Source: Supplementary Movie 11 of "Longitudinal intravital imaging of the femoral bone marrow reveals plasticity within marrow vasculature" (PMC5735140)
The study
The authors fix a small implant holding a gradient-index (GRIN) lens to the mouse femur, so that two-photon microscopy can be repeated in the same deep marrow region of a living mouse.

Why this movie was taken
It belongs to the photoactivation experiments. The mice express photoactivatable GFP (paGFP) in all cells. It is dark until illuminated at 840 nm in a chosen block of tissue, and is then imaged at 940 nm (green). Green therefore marks material that was inside the activated block, or has come from it. There is one panel with a grid; no blood vessel label is visible in the two frames checked. The clock runs from 0:00 to 209:00, probably minutes:seconds (about 3.5 h). The scale bar length is not printed; 50 µm is likely. This movie's own description was not available: the femur, the implant and the delay after activation are inferred from the related figure.

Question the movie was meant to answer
What happens to the photoactivated region and its labelled cells over the recording?

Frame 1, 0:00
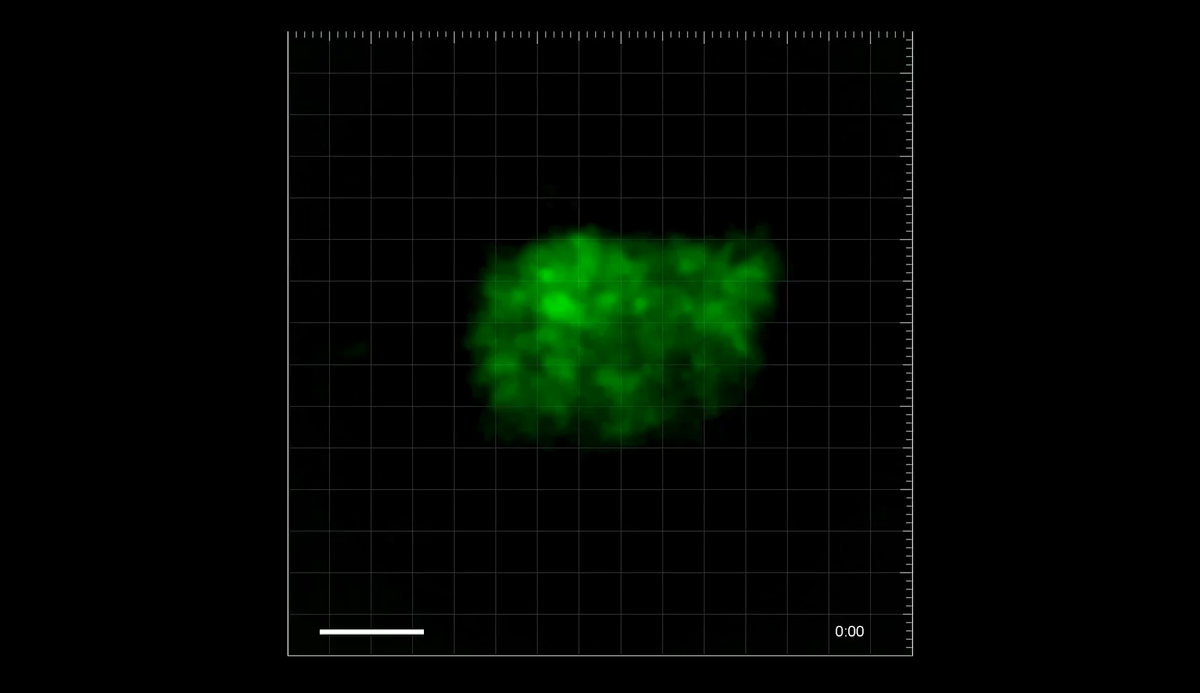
Bone marrow is a dense, soft tissue in which blood-forming cells at every stage of maturation sit packed among stromal cells and thin-walled sinusoids, through which mature leukocytes leave for the circulation. Other intravital work shows a wide range of motility here: marrow B-lineage cells crawl at a mean of about 3.7 µm per minute but make little net progress, and many plasma cells barely move (PMC11466647). All cells in this mouse carry paGFP, so activating one block tags a whole neighbourhood by position rather than by cell type. Because activated paGFP normally stays inside the cell that made it, the experiment asks which residents stay, which migrate out, and whether unlabelled cells move in to replace them.

At the start, the labelled population is still together. Cells fill a compact block, roughly 150 by 100 µm if the bar is 50 µm, with fairly abrupt borders and almost no signal in the surrounding marrow, so little dispersal has occurred since activation. The legend of a companion recording gives an activated depth of only 9 µm, about one cell layer, so cells that change depth could appear or vanish without travelling sideways. Within the block, cell-sized bright spots sit in a dimmer, merged mass, and the lower-right corner is already sparse, probably reflecting differences in paGFP content, activation or depth. The darker gaps could be vessels, weakly expressing cells or unlabelled arrivals. A few very faint patches outside could be early emigrants or autofluorescence; one frame cannot tell.

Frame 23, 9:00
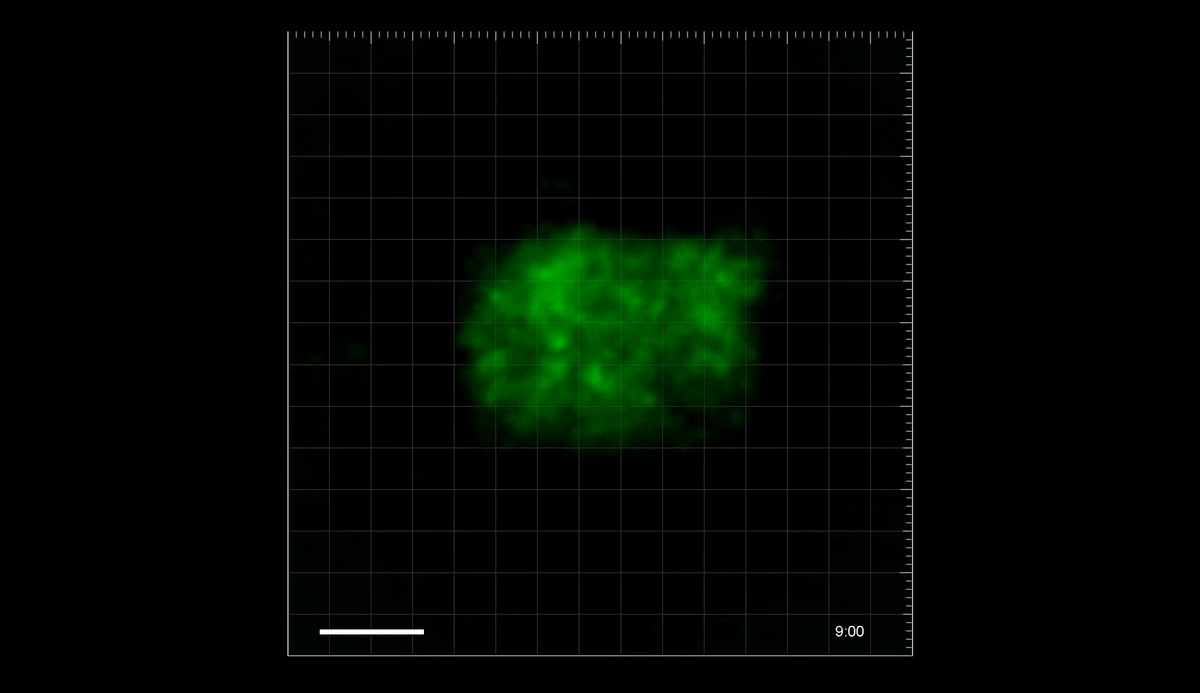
Over these nine minutes the labelled marrow cells mostly rearrange locally rather than disperse. The block keeps its footprint while the pattern inside it changes. The brightest cluster, near one corner, loses its distinct spots within about four minutes. Meanwhile a patch in the lower centre becomes more compact and stays near its starting place, and new cell-sized spots appear elsewhere. Because some spots brighten as others fade, bleaching alone is unlikely. Probably motile leukocytes are crawling past more sedentary neighbours and in and out of the imaged depth, though the cells are too crowded to track individually with confidence.

The left and right borders both shift a few micrometres the same way, which suits slight tissue drift better than outward migration. The two faint patches outside the block remain near their original positions, so autofluorescence or stationary cells now seem likelier than early emigrants. No clear exodus has begun, and the sparsely labelled lower corner cannot yet be attributed to replacement by unlabelled cells.

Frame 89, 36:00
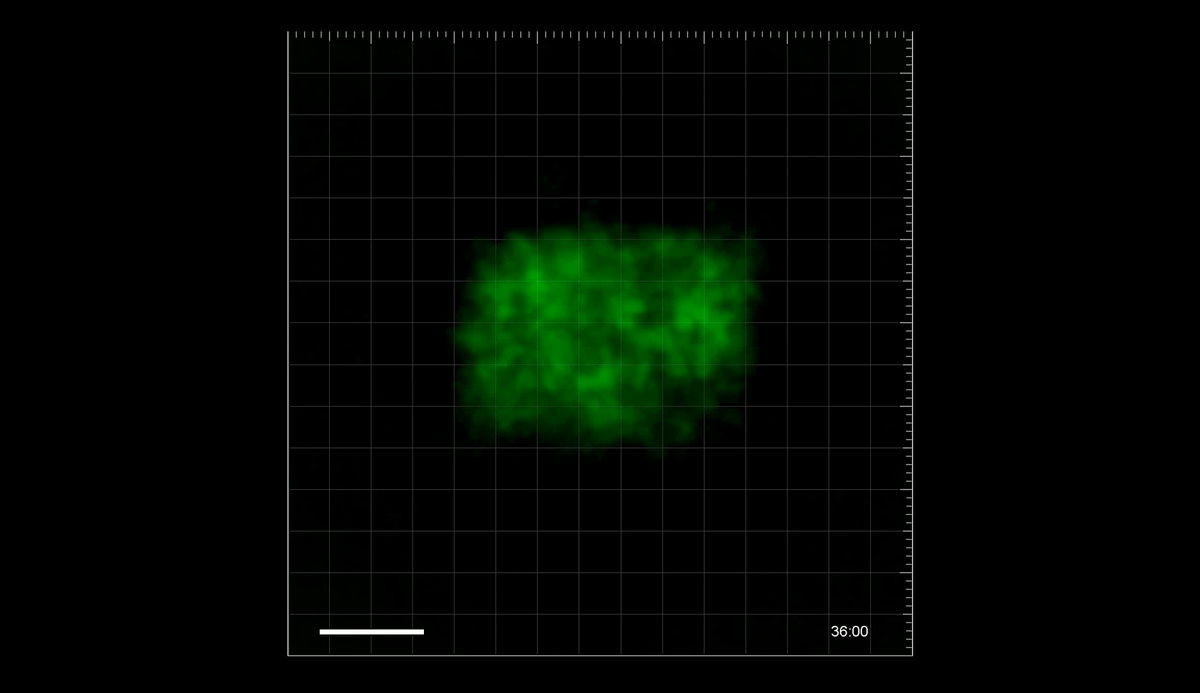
The labelled neighbourhood stays together over these 27 minutes, so reshuffling within it still outweighs net emigration. The block keeps its outline to within a few micrometres, about what tissue drift would produce, and the marrow around it stays almost empty of paGFP.

Inside, slow and fast behaviour coexist. The lower-centre patch changes shape, from a pair of spots to a branched form, yet remains within several micrometres of its 9:00 position. This suggests one or a few cells that stay put while changing shape, though successive cells occupying one niche could look similar. Near the right border, labelled cells form a bright cluster, clear from 27:00 onward. The general blurring at 22:00 reverses, so it is probably a brief focus shift.

By 36:00 the interior is more mottled, with roughly cell-sized dark gaps beside that cluster and toward the left. Unlabelled cells may be starting to mix in, but a vessel or labelled cells shifting in depth would look alike. A few faint specks beyond the upper border are too weak to call emigrants.

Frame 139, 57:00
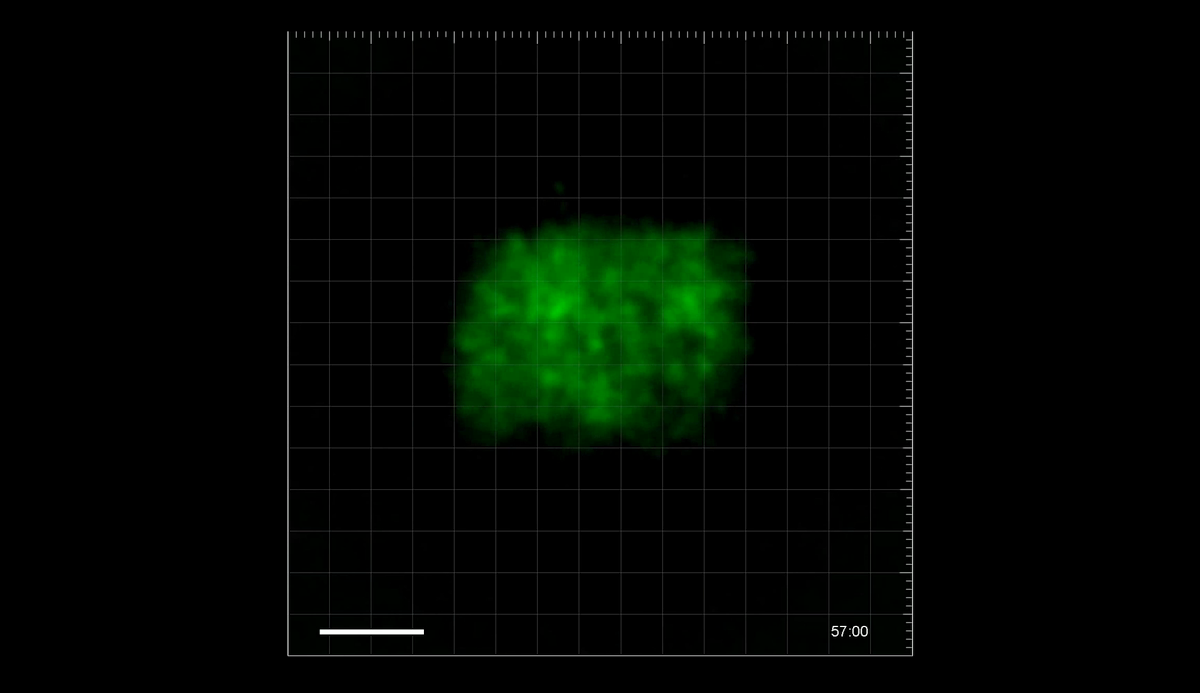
The labelled marrow cells still keep to their neighbourhood while their arrangement turns over within a few minutes. The block's outline moves only a few micrometres, and the upper-left bright group breaks up and re-forms between neighbouring time points. The cluster near the right border persists but tightens by about 50:00 and then weakens, as if cells were leaving a slower core or changing depth.

The lower-centre patch loses its branched form by 43:00 and spreads into a broader area, so a changing local group now seems likelier than one stationary cell. The dark gap beside the right cluster has largely filled by 57:00 while others open, and the lower-right corner, sparse at the start, now carries about half as much signal again while the opposite corner has not changed. Labelled cells have therefore probably mixed into that corner, or risen into the imaged depth, which weakens the idea of steady replacement by unlabelled cells.

Just outside the upper border, a faint, roughly cell-sized body is clearer from 47:00. It changes shape but moves only about 5 µm. It is probably a labelled cell probing its surroundings, though whether it came from the block was not seen.

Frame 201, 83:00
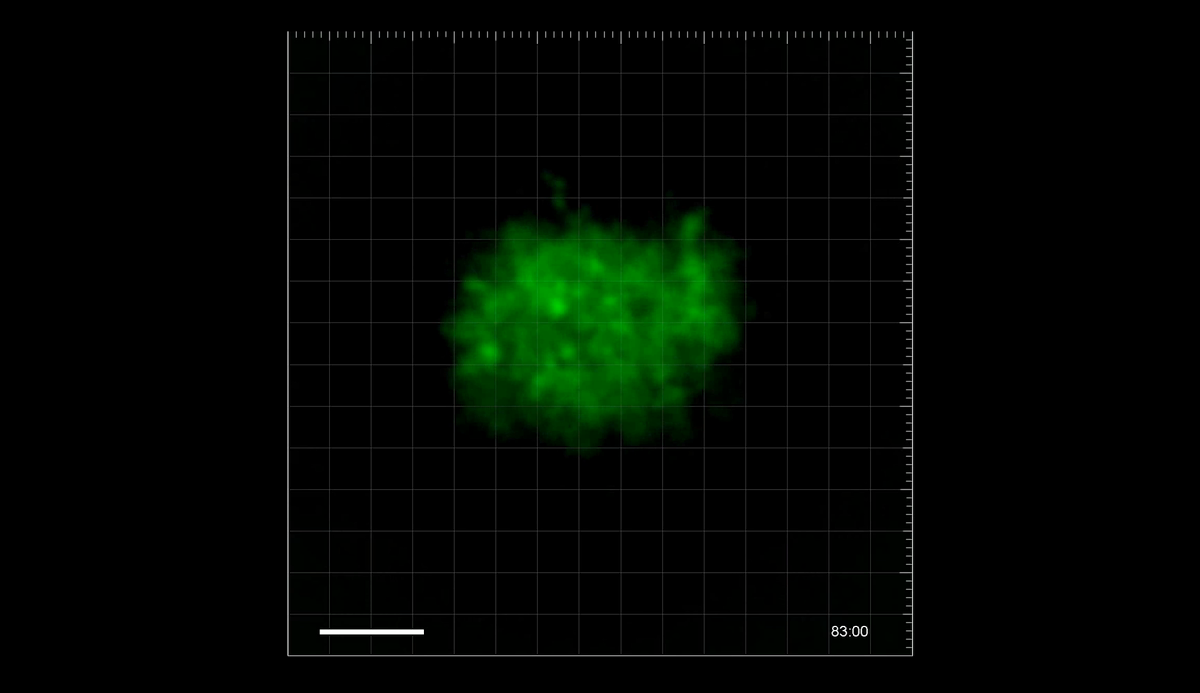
The labelled neighbourhood is starting to lose its sharp edge, although most cells remain within it. At the upper right, a column of labelled cells takes shape from about 70:00. By 83:00 its tip reaches roughly 5 µm past the old border. In the lower-right corner, which had been filling, a dark gap opens and the faint rim draws in by roughly 5 µm, while the brighter label just inside it holds or advances. Drift alone would not move neighbouring edges so unequally, so cells are probably crossing the boundary in both directions, with unlabelled ones perhaps filling the gap. Cells moving in depth could contribute.

The faint body above the block grows from a spot into a beaded, bent strand about 15 µm long by 70:00, then stays put. It probably belongs to an anchored cell extending processes, or to a short file of cells. This weakens the case for a free emigrant.

Near the left border, a bright cell-sized spot persists from about 74:00 within a few micrometres, suggesting a sedentary cell while its surroundings keep rearranging.

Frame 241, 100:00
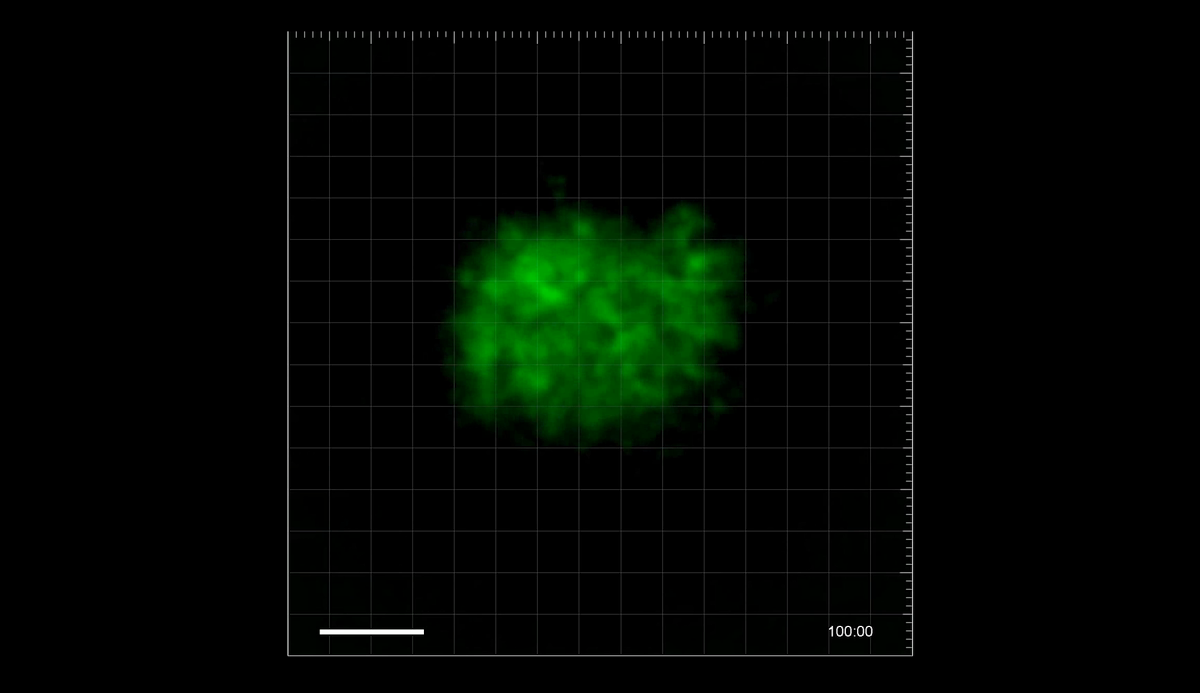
The labelled marrow cells are neither streaming out nor fixed in place: the edge keeps loosening slightly while different residents hold their positions for different times. The upper-right column rounds into a lobe by 88:00, set off by a notch, but its tip advances only a few micrometres. This weakens directed emigration there and suggests a small group probing the border. The lower-right corner stays ragged, with faint spots near its edge, consistent with slow mixing with unlabelled neighbours.

Inside, the bright spot near the left border holds position until 97:00, then gives way to a diffuse strip, so its cell probably spread, left or changed depth. Nearby, an elongated patch becomes a compact spot by 100:00, while an oblique streak right of centre persists from about 91:00.

Small specks appear briefly up to about 50 µm outside. They could be fast leukocytes crossing the imaged depth, debris or noise; none can be traced to the block. The strand above fades but remains anchored.

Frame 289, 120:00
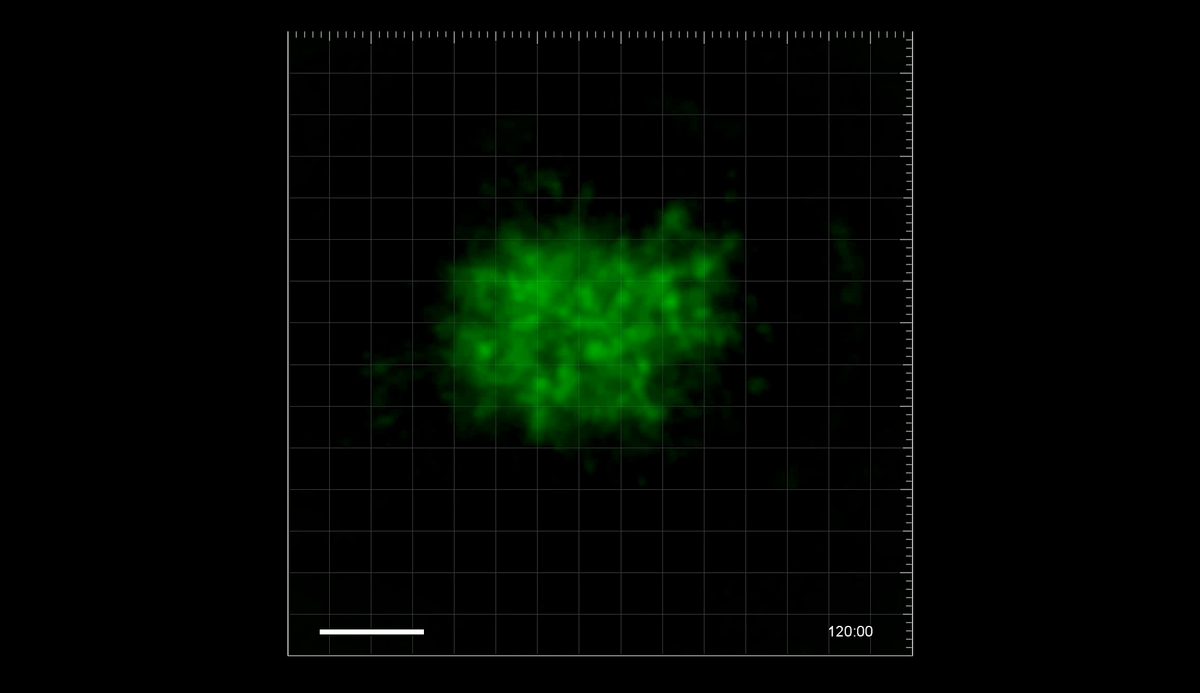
The labelled marrow cells stay largely in place up to 119:00. A cell-sized spot beside the upper-left bright group holds position within a few micrometres from 103:00 to 116:00, probably a sedentary cell among shifting neighbours. The upper-right lobe narrows into a finger by 110:00 and its tip brightens at 113:00 without advancing, which again suggests local probing rather than emigration. The lower-right edge stays ragged without a clear further retreat.

Between 119:00 and 120:00 the whole pattern changes at once: the interior resolves into more discrete spots and gaps, the field jumps about 3 µm, and faint bodies appear on nearly every side, including a curved strip about 50 µm beyond the right border. No cell could cross that distance in a minute, so the recording was probably restarted with different focus or detection. A companion recording of this block (Supplementary Movie 10), which adds a vessel label, begins at this minute. About two-thirds of the outside signal overlies vessels that cover under a third of that area, so perivascular cells or autofluorescent vessel-wall cells are likelier than emigrants. The vessel dye alone is unlikely to explain them, since bright vessel stretches carry almost no signal. A spot near the left border, lost soon after 98:00, is back within about 3 µm, so its cell had probably stayed at another depth.

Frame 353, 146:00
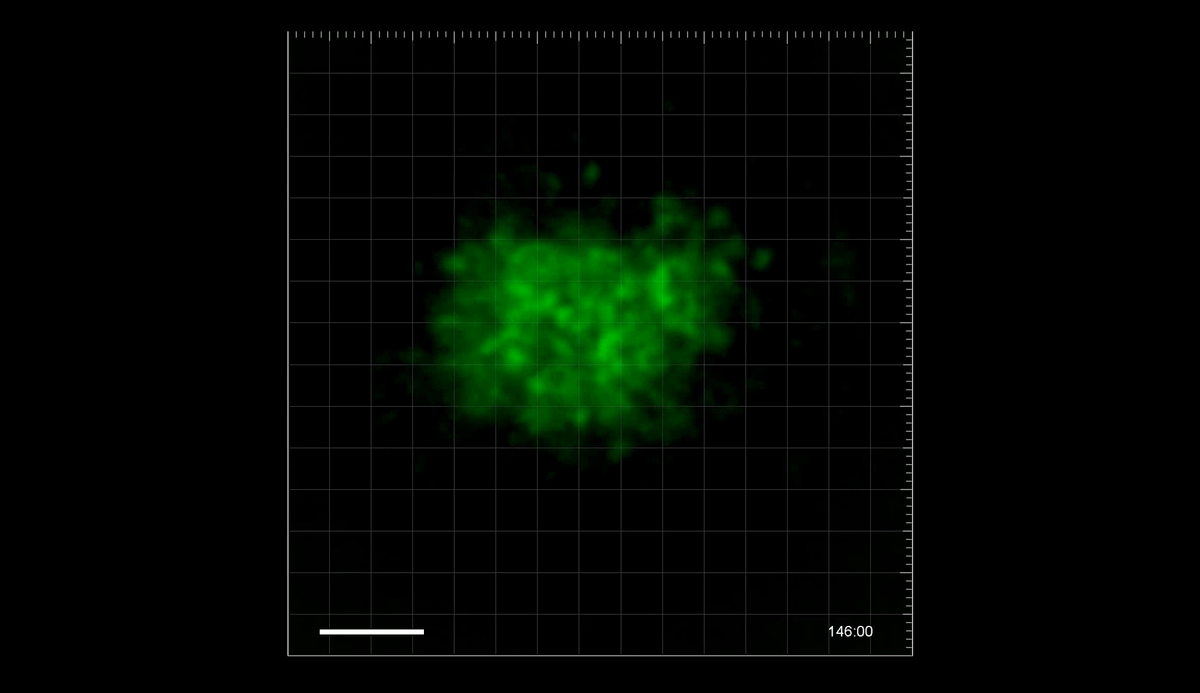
The labelled marrow cells are now separating one by one from the edge of the neighbourhood, while most remain inside. The upper-right finger pinches into a cell-sized body at its tip by 128:00, but that body hardly advances before a lobe replaces it. With the vessels added from the companion recording, this finger lies in a cleft of marrow between two sinusoids, so the vessels may shape where cells can probe.

The clearest departure is beside it. A labelled cell at the upper-right corner at 142:00 appears to come free by 144:00, about 11 µm away, and by 146:00 stands alone about 10 µm beyond the border, in a vessel-free gap. Its net speed, about 3 µm per minute, is a plausible leukocyte crawl. Above the block, a spot first clear at 133:00 shifts outward by only several micrometres, probably a slower cell.

The distant strip and left-hand patches stay put, favouring sedentary vessel-associated cells or autofluorescent stroma over an exodus. Inside, a lower-left spot holds position from 138:00 while bright groups around it reorganize. Dim label reappears in the lower-right corner by 146:00, which looks less like steady replacement and more like two-way mixing or changing depth.

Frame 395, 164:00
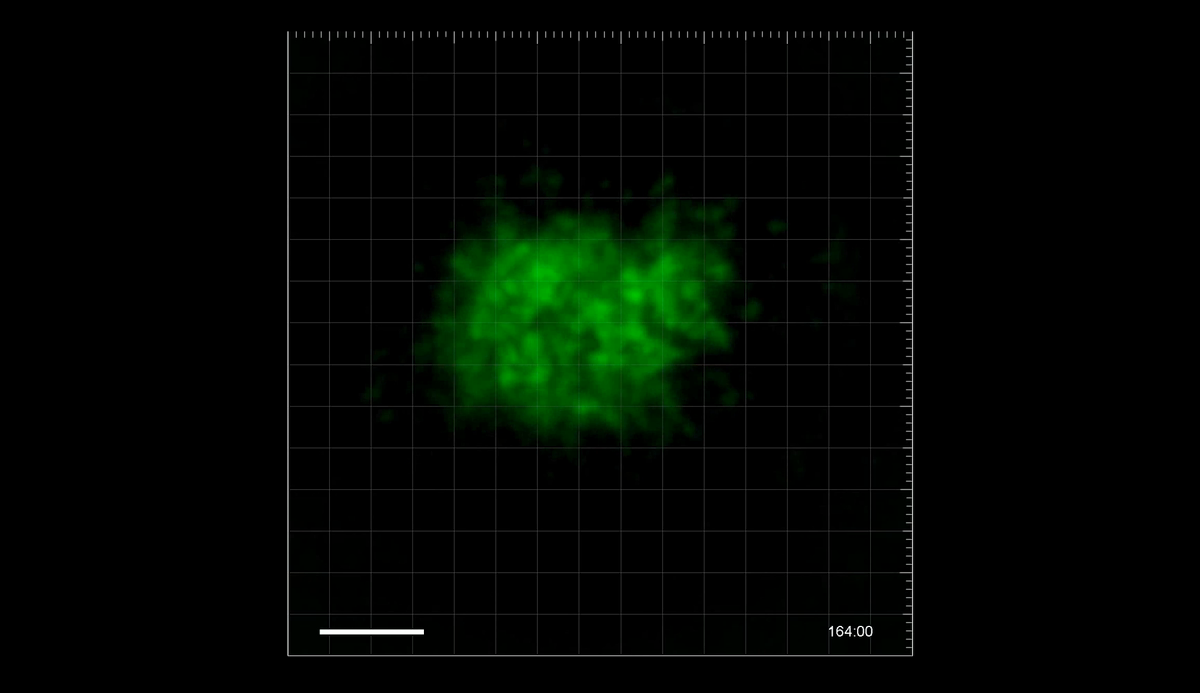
A labelled marrow cell that left the block now appears to reach a sinusoid, while most of the neighbourhood holds together. The body beyond the right border creeps only about 6 µm between 146:00 and 161:00, in the gap between block and vessel. In the single minute to 162:00 it steps about 12 µm and dims, and at 164:00 it is still where it landed. In the companion recording that step carries it from the dark gap onto the labelled vessel, and a circle marks this cell. Waiting beside a vessel and then crossing quickly fits a leukocyte entering a sinusoid, a step in egress from marrow, as described for immature B cells (PMC2823786). Whether it lies in the lumen, in the wall or above the vessel is not resolved, and its cell type is unknown.

The spot above the block instead fades by 152:00 without travelling farther, so it was not a sustained emigrant in this plane. The distant strip and left-hand patches remain in place.

Inside, the lower-left spot persists until 152:00, then disperses, so residence there is temporary. Dark gaps and a deeper indentation on the lower right by 164:00 could mean unlabelled cells mixing in, but labelled cells changing depth remain an alternative.

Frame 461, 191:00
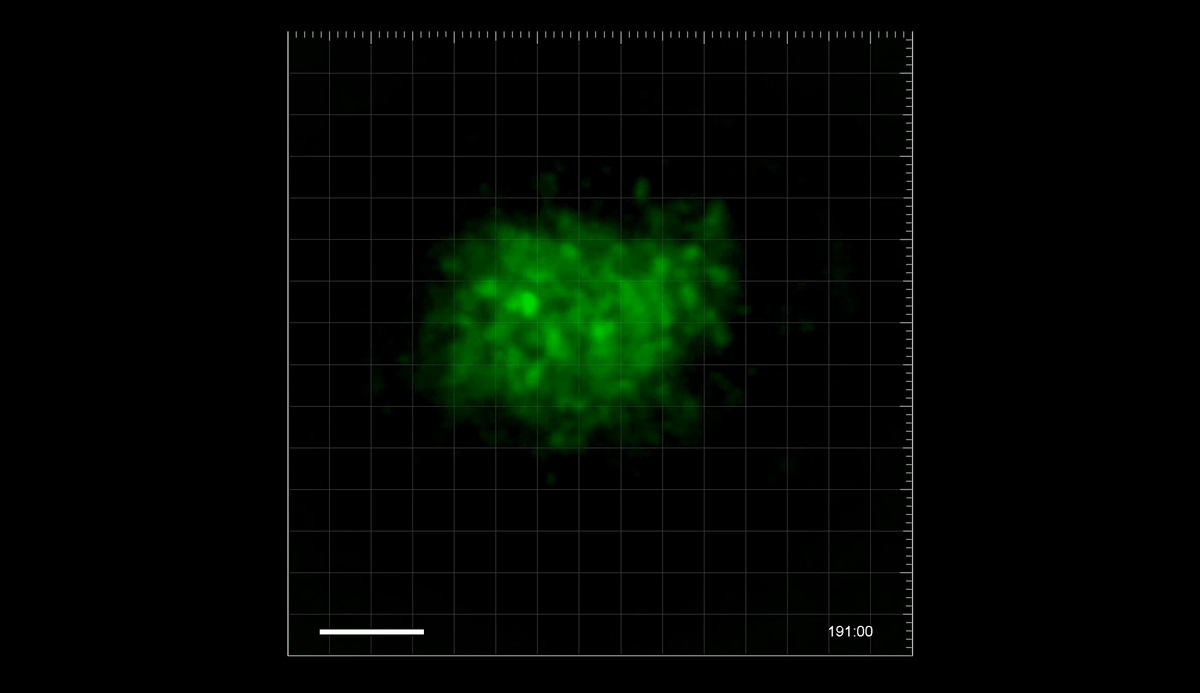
The labelled marrow cells still hold together as one neighbourhood after three hours, with most individuals lingering around its edge rather than streaming away. The cell that stepped onto the vessel stays within about 3 µm until 168:00, growing faint, and is gone by 169:00. That would fit a leukocyte pausing on a sinusoid wall before the blood carried it off, although leaving the imaged depth would look the same. It is the one departure followed minute by minute.

Above the block, a body becomes distinct from the upper-right labelled tissue by 173:00. It shifts about 7 µm along the border between 179:00 and 180:00, then holds position at 191:00, still in the marrow cleft between two sinusoids. This pause-and-step behaviour fits a slow local explorer. A second body nearby creeps sideways, then fades by 191:00, perhaps by changing depth.

Inside, a cell-sized spot left of centre stays put from 178:00 to 191:00 and brightens while its neighbours rearrange, so it is probably a sedentary cell. The lower-right indentation partly refills with dim label, again favouring two-way mixing or depth changes over steady replacement.

